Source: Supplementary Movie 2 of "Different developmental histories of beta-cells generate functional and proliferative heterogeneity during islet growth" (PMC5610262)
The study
The authors follow beta-cells in the zebrafish primary islet during growth, using lineage tracing, proliferation markers and calcium imaging.

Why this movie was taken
It is part of the calcium imaging of islets from 25 days post-fertilization Tg(ins:GCaMP6s);Tg(ins:mKO2-nls) animals. The islet was dissected, embedded in a fibrin gel and filmed live ex vivo by confocal microscopy. Beta-cells express the calcium sensor GCaMP6s (green, brighter when intracellular calcium rises) and nuclear mKO2 (red/orange, marks beta-cell nuclei). The islet was kept in 5 mM glucose (baseline), then given 10 mM and 20 mM D-glucose, and finally 30 mM KCl, which depolarizes the cells; solutions were added without changing the bath. The label at top left gives the current condition. Single panel. The authors oriented islets along the anterior-posterior axis, but the frames do not mark which end is which. Frame interval is not stated. Scale bar 15 µm.

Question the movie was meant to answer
Does calcium in individual beta-cells change under each condition, and in which cells and where in the islet?

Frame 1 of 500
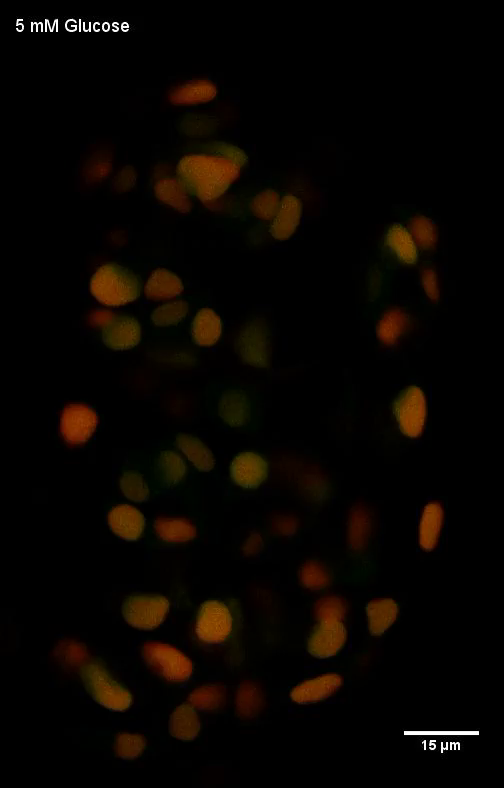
The beta-cells of this juvenile zebrafish islet are at rest in 5 mM glucose: nearly all the visible signal is nuclear mKO2, and the cytoplasm around the nuclei is almost dark for GCaMP6s, as expected if cytosolic calcium is low. From other work, a mature beta-cell senses glucose by metabolising it. Rising ATP closes K-ATP channels, the membrane depolarises, voltage-gated calcium channels open, and the calcium influx triggers insulin release, while gap junctions can couple neighbouring cells. The 10 and 20 mM steps will test that whole chain. KCl depolarises the membrane directly, so a cell silent in glucose but responsive to KCl would have working calcium entry and a limit further upstream.

The labelled nuclei lie around the rim and through much of the islet, leaving one interior region sparse; it may hold other endocrine cells, vessels or beta-cells outside this optical plane. Nuclei differ in mKO2 brightness, probably through focal depth and reporter level. Some also carry signal in the GCaMP6s channel, but its sharp nuclear outline could be mKO2 bleed-through, so it is weak evidence of calcium activity. One frame cannot exclude brief spontaneous transients, and it does not yet show which cells can respond.

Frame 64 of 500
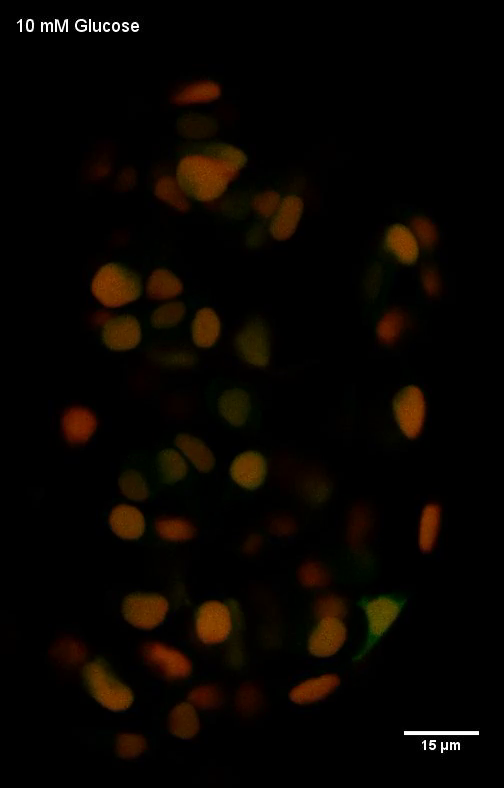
One beta-cell at the islet rim becomes active before any extra glucose is given. Its cytoplasm, dark at the start, fills with GCaMP6s signal by frame 11, still in 5 mM glucose, revealing a tapered cell body around its mKO2 nucleus. The signal dips around frame 33, recovers, and persists after the change to 10 mM, so the islet was not uniformly at rest at baseline. Because the rise precedes the step, it cannot be a response to 10 mM. This cell probably has a lower glucose threshold or is spontaneously depolarised; stress from dissection could also raise its calcium.

Nearby beta-cells stay dark, so its activity is not visibly recruiting them, which suggests weak functional coupling here or neighbours too polarised to follow. The rest of the islet shows no clear response early in 10 mM, but added glucose may still be diffusing through the gel and being metabolised, so these cells cannot yet be called unresponsive.

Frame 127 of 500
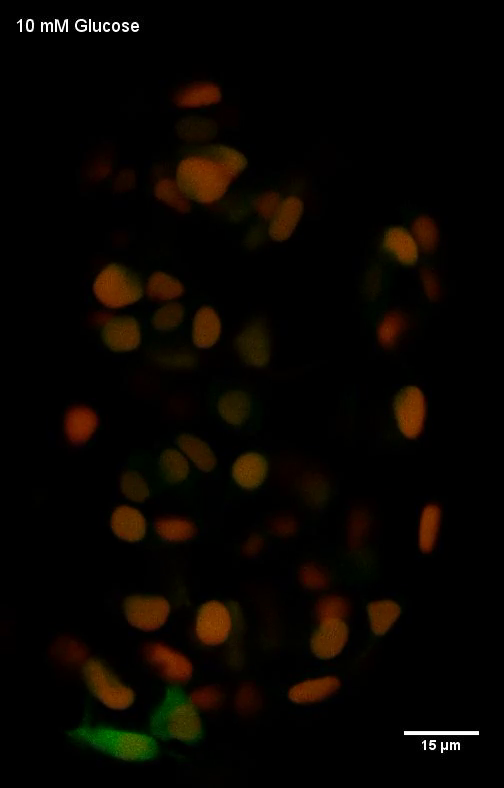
Two adjacent beta-cells at one pole of the islet now raise their calcium, the first clear activation to begin in 10 mM glucose. The outermost one starts first: GCaMP6s signal is faint in its cytoplasm by frame 117 and strong by frame 120, and its inner neighbour begins to rise only a few frames later and is bright by frame 127. The delay after the step fits glucose having to diffuse in and be metabolised before K-ATP channels close, although spontaneous activity remains possible. The staggered onset could reflect gap-junction spread from one cell to the next, or two cells with similar thresholds; one pair firing once cannot separate these.

The rim cell active since baseline is fluctuating rather than simply shutting down. Its calcium falls close to baseline by frame 105, rises again briefly around frame 111, and is low once more from about frame 121, so its cytoplasm is dark at frame 127. Extra glucose has not held it on; it has probably repolarised between bursts. Most other beta-cells remain silent, so 10 mM has so far recruited only a local few, not an islet-wide wave.

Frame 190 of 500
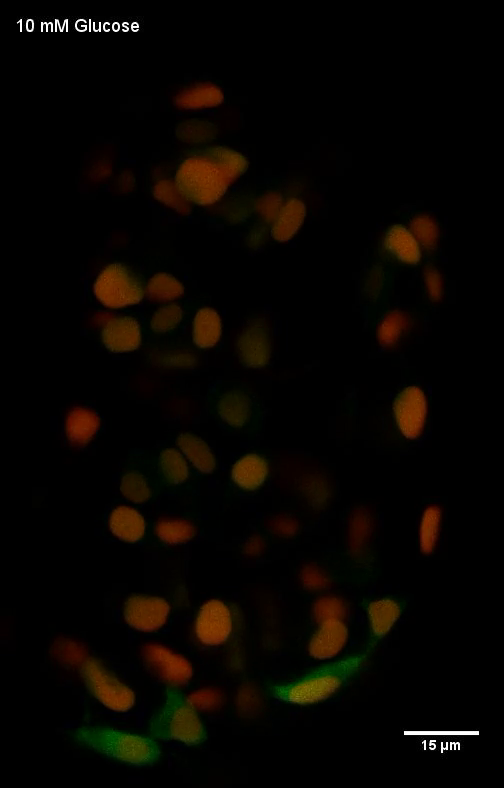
The rim cell that was active at baseline switches back on in 10 mM glucose, and one new beta-cell joins beside it at the same end of the islet. The rim cell, dark since about frame 121, refills its tapered cytoplasm with GCaMP6s signal between frames 138 and 144, then its calcium swings down and up and is low again at frame 190. This repeated on-off pattern looks like slow calcium bursting, probably from a membrane that depolarises and repolarises in turn, and is hard to explain by lasting damage. The flattened cell next to it, whose tip points toward it, is only faintly lit at frame 179 but bright by frame 186.

The flattened cell had stayed dark through every earlier active phase of its neighbour. That argues against tight electrical coupling, which would normally bring neighbours up almost together, and fits separate glucose thresholds. In isolated adult zebrafish islets, too, nearby beta-cells lack synchrony (PMC6546968). The first pair remains active but about a third dimmer than at its peak, a slowly sagging plateau that probably rests on continued calcium entry.

Most beta-cells, including those in the interior and at the far pole, remain silent. Because the responders occupy one end, sensitivity may vary by region, though uneven glucose arrival could also contribute.

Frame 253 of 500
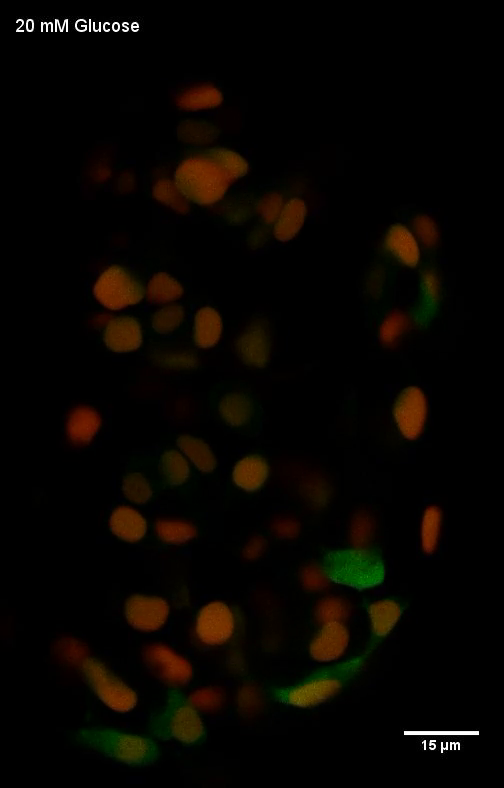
Beta-cell recruitment continues across the change to 20 mM glucose and now extends outside the responsive pole. A broad cell just inward of the active flank begins to fill with GCaMP6s signal around frames 193 to 195, while the islet is still in 10 mM, is half-way up at the solution change and peaks near frame 233. Its start is therefore a late 10 mM response, although the added glucose may have helped it climb. Around frame 217 a slender cell much farther along the same flank lights up and stays on. This is the first onset in 20 mM, so glucose competence is not confined to one end.

The tapered rim cell keeps bursting, with its calcium nearly at baseline around frame 221 and up again by frame 248; more glucose has not turned its bursts into a plateau. The flattened cell declines slowly and the first pair falls to about half its peak despite more glucose, perhaps through partial repolarisation or calcium-channel inactivation. Cells beside each new responder stay dark, again arguing against strong coupling. Most beta-cells remain silent even at 20 mM; whether they fail at glucose sensing or at calcium entry awaits KCl.

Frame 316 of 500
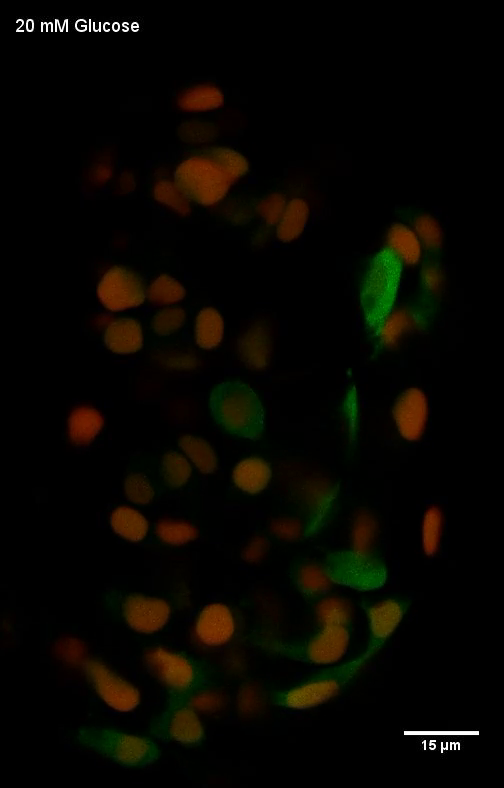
Beta-cell recruitment speeds up under 20 mM glucose and reaches the interior for the first time. Beside the slender cell that has been active since about frame 217, a larger cell on its inner side begins to rise by frame 274 and is strongly lit by frame 285. It holds a plateau while the slender cell dims. Its delay of some 60 frames again favours individual thresholds over tight coupling. A cell adjoining the first responding pair joins around frame 285, and the tapered rim cell, at rest from about frame 277, resumes by frame 289.

Then several separated cells start within a few frames of each other. Between frames 309 and 316 calcium rises in a crescent-shaped cell inside the responsive pole, in a small cell beside the broad responder, in a thin process along the flank and in a rounded central cell, whose cytoplasm now rings its mKO2 nucleus; a cell on the other side of the pole is faintly starting. A second process in line with the first has been lit since about frame 300. The cluster could mean glucose reaching a shared threshold deeper in the islet, a diffusible or locally coupled signal, or chance.

The far pole and most of the opposite flank remain silent, so regional bias persists despite the wider recruitment.

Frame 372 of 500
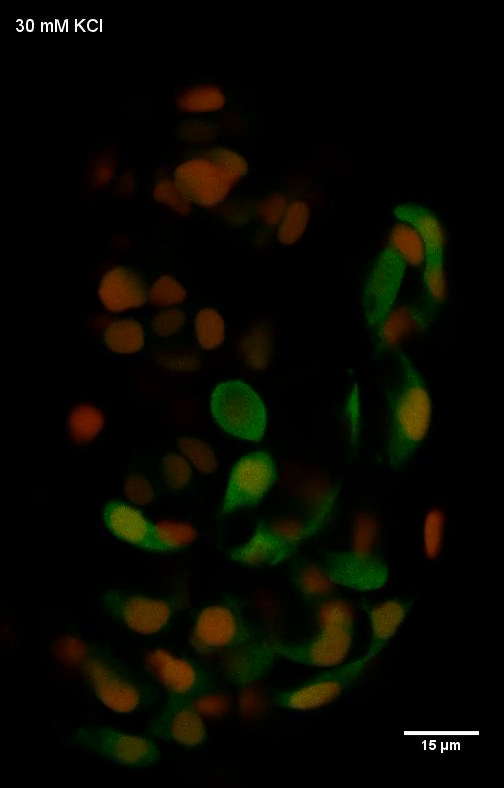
Beta-cells are still being recruited late in 20 mM glucose, and the first KCl frames add only a few more. At the flank, a hook-shaped cell next to the slender responder, with its own mKO2 nucleus and dark until about frame 316, fills by frame 325. The central cell peaks near frame 335, dips to about half by frame 352 and recovers, so its calcium fluctuates. Between about frames 335 and 340 the central cell's neighbour and a spindle-shaped flank cell activate.

A cell on the previously quiet opposite flank begins to rise at about frame 344, together with weak signal in a cell at the responsive pole, and is already bright at frame 350, just before the KCl label appears. By that label it is a late 20 mM glucose response; its signal climbs further in the first KCl frames, which KCl may have boosted.

After the change, an interior cell fills between about frames 357 and 370, apparently continuous with the lower thin process, which makes a single cell owning both processes less likely. It is the first clear onset in KCl, though glucose remains in the bath. The main far-pole groups stay silent, but KCl may still be diffusing in, so failed calcium entry cannot yet be inferred.

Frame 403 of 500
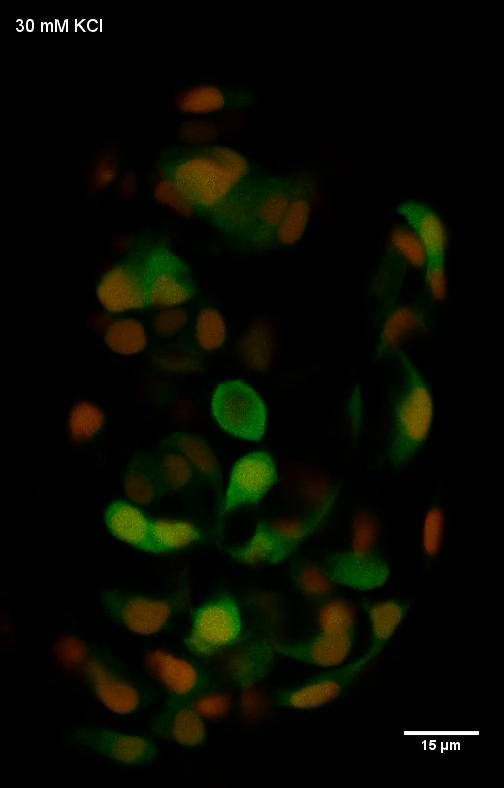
KCl now raises calcium at the far pole, so voltage-gated calcium entry works in cells that were silent through both glucose steps. The first is the outermost rim cell there, whose short cytoplasmic tip lights within frames 372 to 375. In those same few frames a cell inside the responsive pole and an isolated rim cell on the opposite flank also rise, the latter showing mostly as a rise of GCaMP6s signal over its nucleus. Near-simultaneous onsets across dark gaps fit KCl reaching a depolarising level better than spread between cells. Two far-pole groups follow: one fills between about frames 398 and 402, and the other is just starting by frame 403, as cytoplasm around an interior trio of nuclei brightens faintly. Their glucose silence probably reflects a limit upstream, in metabolism, K-ATP closure or threshold, although a late glucose contribution cannot be excluded.

The neighbour of the opposite-flank responder joins only between about frames 375 and 393, some 35 frames or more after its partner, so lags also persist in KCl. Meanwhile the larger flank cell and the thin process near it fade together, while adjacent cells stay bright. Their matching time course suggests local coupling or two parts of one cell; slight tissue movement there may contribute. Some far-pole cells still show little rise.

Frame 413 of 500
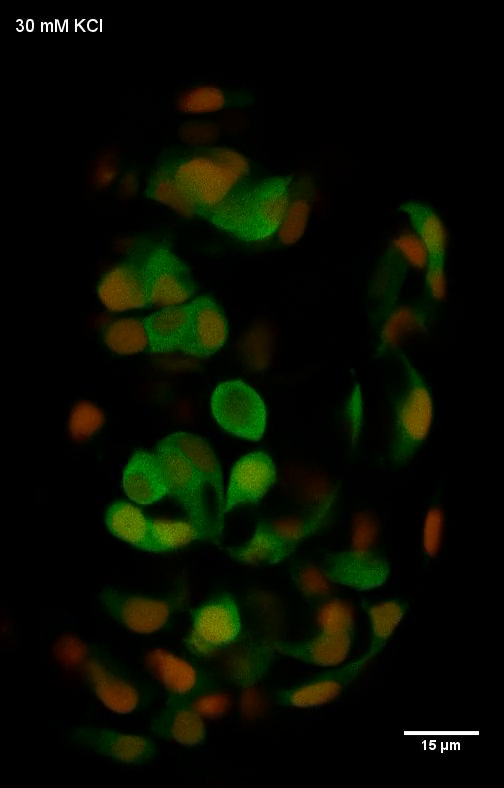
KCl depolarisation is now recruiting the glucose-silent beta-cells in a quick cascade through the interior and far pole. In the far-pole group, GCaMP6s signal strengthens on its inner side by about frame 408 and later shows around the neighbouring nuclei. In the row just inward, one cell begins to rise by frame 405 and its neighbour fills between about frames 408 and 410, while the third cell in the row is only starting at frame 413. All the cells around the interior trio brighten, the outermost becoming strong by frame 413, confirming the faint rise noted earlier. The thin flank process that had faded regains its signal over the same frames, while the larger cell beside it stays dim.

These neighbours follow within a few frames of each other, faster than most, though not all, neighbour pairs in glucose. That fits shared depolarisation crossing slightly different thresholds, though brief coupling is possible. These cells can admit calcium, so their glucose silence probably arises upstream.

Many cells already active at the glucose-responsive pole gain nothing more, perhaps because glucose had already depolarised them or because calcium channels have inactivated. An isolated rim cell beyond the flank shows only a faint trace of signal at its tips, so weak sensor expression or incomplete KCl access could hide a response there.

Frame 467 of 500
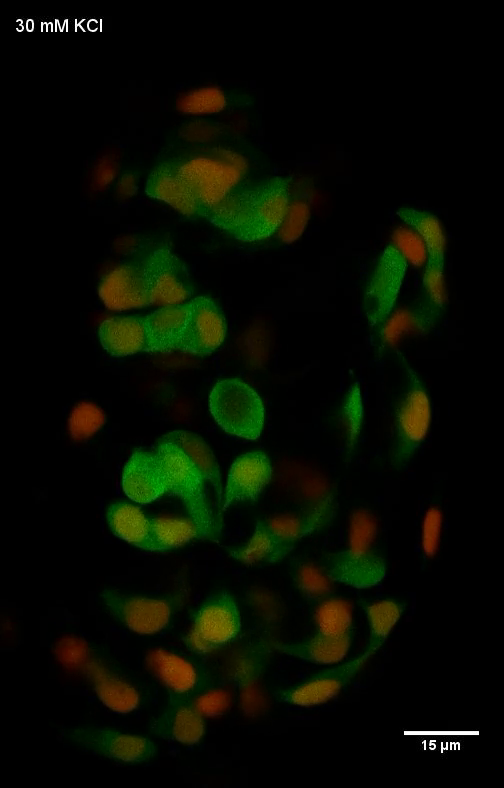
Most KCl-responsive beta-cells now hold raised calcium, while a few stragglers complete the recruitment. In the row inward of the far pole, the third cell, only starting at frame 413, fills with GCaMP6s signal by frame 422, so its calcium entry works too. In the interior trio, the middle cell climbs to a strong signal by about frame 431, while the nearest one stays dimmer. Fixed depolarisation should keep some calcium channels open, balancing influx against extrusion, which probably explains these plateaus. They are not flat: the central cell loses about a quarter of its frame-413 signal and its neighbour nearly half, so influx is probably waning through channel inactivation.

The elongated cell on the inner side of the flank, faint at frame 413, rises gradually to a bright plateau by about frame 440, after the thin process near it had recovered. It appears to be the glucose responder that had faded by frame 403. Its recovery weakens lasting channel inactivation as the cause and favours a pause between bursts, with KCl or residual glucose restarting entry.

Some flank and interior nuclei still show no clear rise around them, and much of the glucose-responsive pole stays at its earlier level, so KCl has not revealed a new response in every labelled cell.

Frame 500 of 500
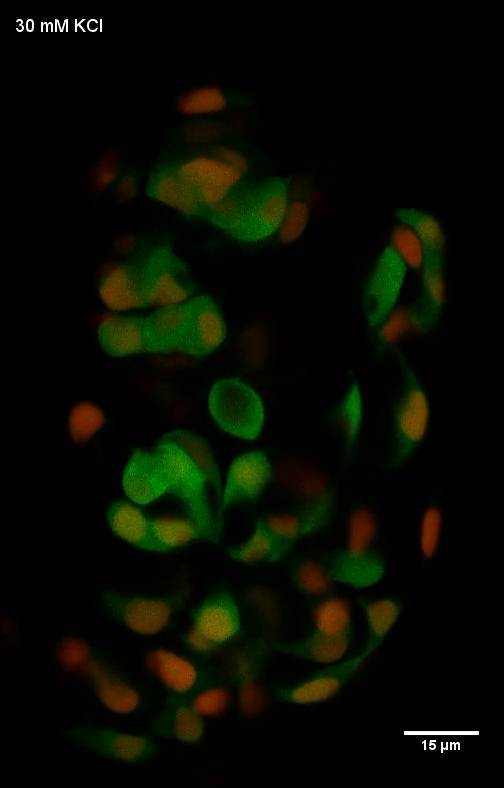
The KCl-depolarised beta-cells stay in their raised-calcium plateau to the end, with no new cell joining and none returning to dark. GCaMP6s signal slips by about a tenth in the row inward of the far pole and in the far-pole group, and by about a sixth in the central cell and the outermost cell of the interior trio, while the nearest trio cell and the larger flank cell hold steady. Calcium influx through channels that have not inactivated probably still roughly balances pumping and extrusion; the uneven decline points to partial channel inactivation in some cells more than to uniform sensor bleaching.

A few flank, interior and rim nuclei still lack a clear cytoplasmic rise, so slow KCl arrival becomes a less likely reason. Low sensor expression, poor cell health, refractory channels or cytoplasm outside the plane remain possible.

Across the movie, glucose recruited fewer than half of the labelled cells, mostly one by one but with a small cluster late in 20 mM, and mainly at one pole and flank plus a few interior and opposite-side cells. KCl also activated the far pole and most of the interior. Calcium entry is therefore more widespread than glucose responsiveness, which points to an upstream limit in many cells, though one islet in one optical plane cannot establish the regional pattern.

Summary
Beta-cells turn glucose into calcium entry: metabolism raises ATP, K-ATP channels close, the membrane depolarises and calcium channels open (known from other work, including adult zebrafish islets, PMC6546968). In 5 mM glucose almost all cells were quiet, except one rim cell active from about frame 8, which kept bursting on and off through 10 and 20 mM. In 10 mM glucose, cells at one pole joined one or two at a time (frames 115–190), and a broad cell just inward began near frame 194, before the change to 20 mM. In 20 mM, recruitment spread along the adjoining flank (frames 217–285), then several separated cells started together around frames 309–318, including a central one; others followed up to frame 347, one on the opposite flank. Early responders dimmed, while others paused and restarted, so activity was not locked to glucose dose. KCl, labelled from frame 351, first added scattered cells (frames 357–375). Many interior and far-pole cells then rose between about frames 398 and 422, and most stayed raised, with some decline, to frame 500. Calcium entry was therefore available in more cells than glucose activated, so many silent cells were probably limited upstream, in metabolism, K-ATP closure or threshold.

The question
Partly answered. Calcium does change in individual beta-cells, and the responders differ by condition. At 5 mM one rim cell was active (frame 11); at 10 mM, that cell and a few others at one pole (frames 127, 190, 200); at 20 mM, additional cells along the adjoining flank, in the interior, across the pole and on the opposite flank (frames 217–347); in KCl, many previously silent interior and far-pole cells (frames 372–422). Frames 316 and 413 show the contrast best. The regional pattern is clear only for this islet and optical plane. The poles cannot be named, glucose effects accumulate with time, and a few cells show no rise even in KCl, so their silence in glucose cannot be interpreted.

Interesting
1. Coupling looks weak but not absent. The bursting rim cell left its flattened neighbour dark for about 170 frames, and two flank neighbours started some 60 frames apart. Yet the first pair started about 6 frames apart, several cells joined within about 10 frames late in 20 mM, and a flank cell and a nearby thin process faded in step. In isolated adult zebrafish islets beta-cells are poorly synchronised and the connexin 36 orthologue was not detected (PMC6546968), while in larvae in vivo they are coupled in a nerve-dependent way (PMC9007585). Moderately sure that coupling is weak here; test with gap-junction blockers, paired recordings and timed imaging.

2. Reporter levels do not always match. Some isolated rim cells with strong mKO2 showed only a small KCl rise (a short cytoplasmic tip, a rise over the nucleus, or faint tips), whereas the large flank responder at frame 316 is strongly lit but has only a faint mKO2 nucleus. Cells might differ in age or current insulin-promoter activity, with stable mKO2 outlasting GCaMP6s. Low confidence, because nuclei and cytoplasm may be partly out of plane and dim GCaMP6s may only mean low calcium. Test with z-stacks, ionomycin, insulin staining and birth-dating.

3. One rim cell was active before added glucose and went on bursting in 10 and 20 mM, with near-silent pauses around frames 105, 121–137, 221 and 277–285. It could have a low threshold or an intrinsic rhythm; stress from dissection could still have started it. Sure of the bursting, unsure of the cause; test with long baselines, low glucose, diazoxide and in vivo imaging.

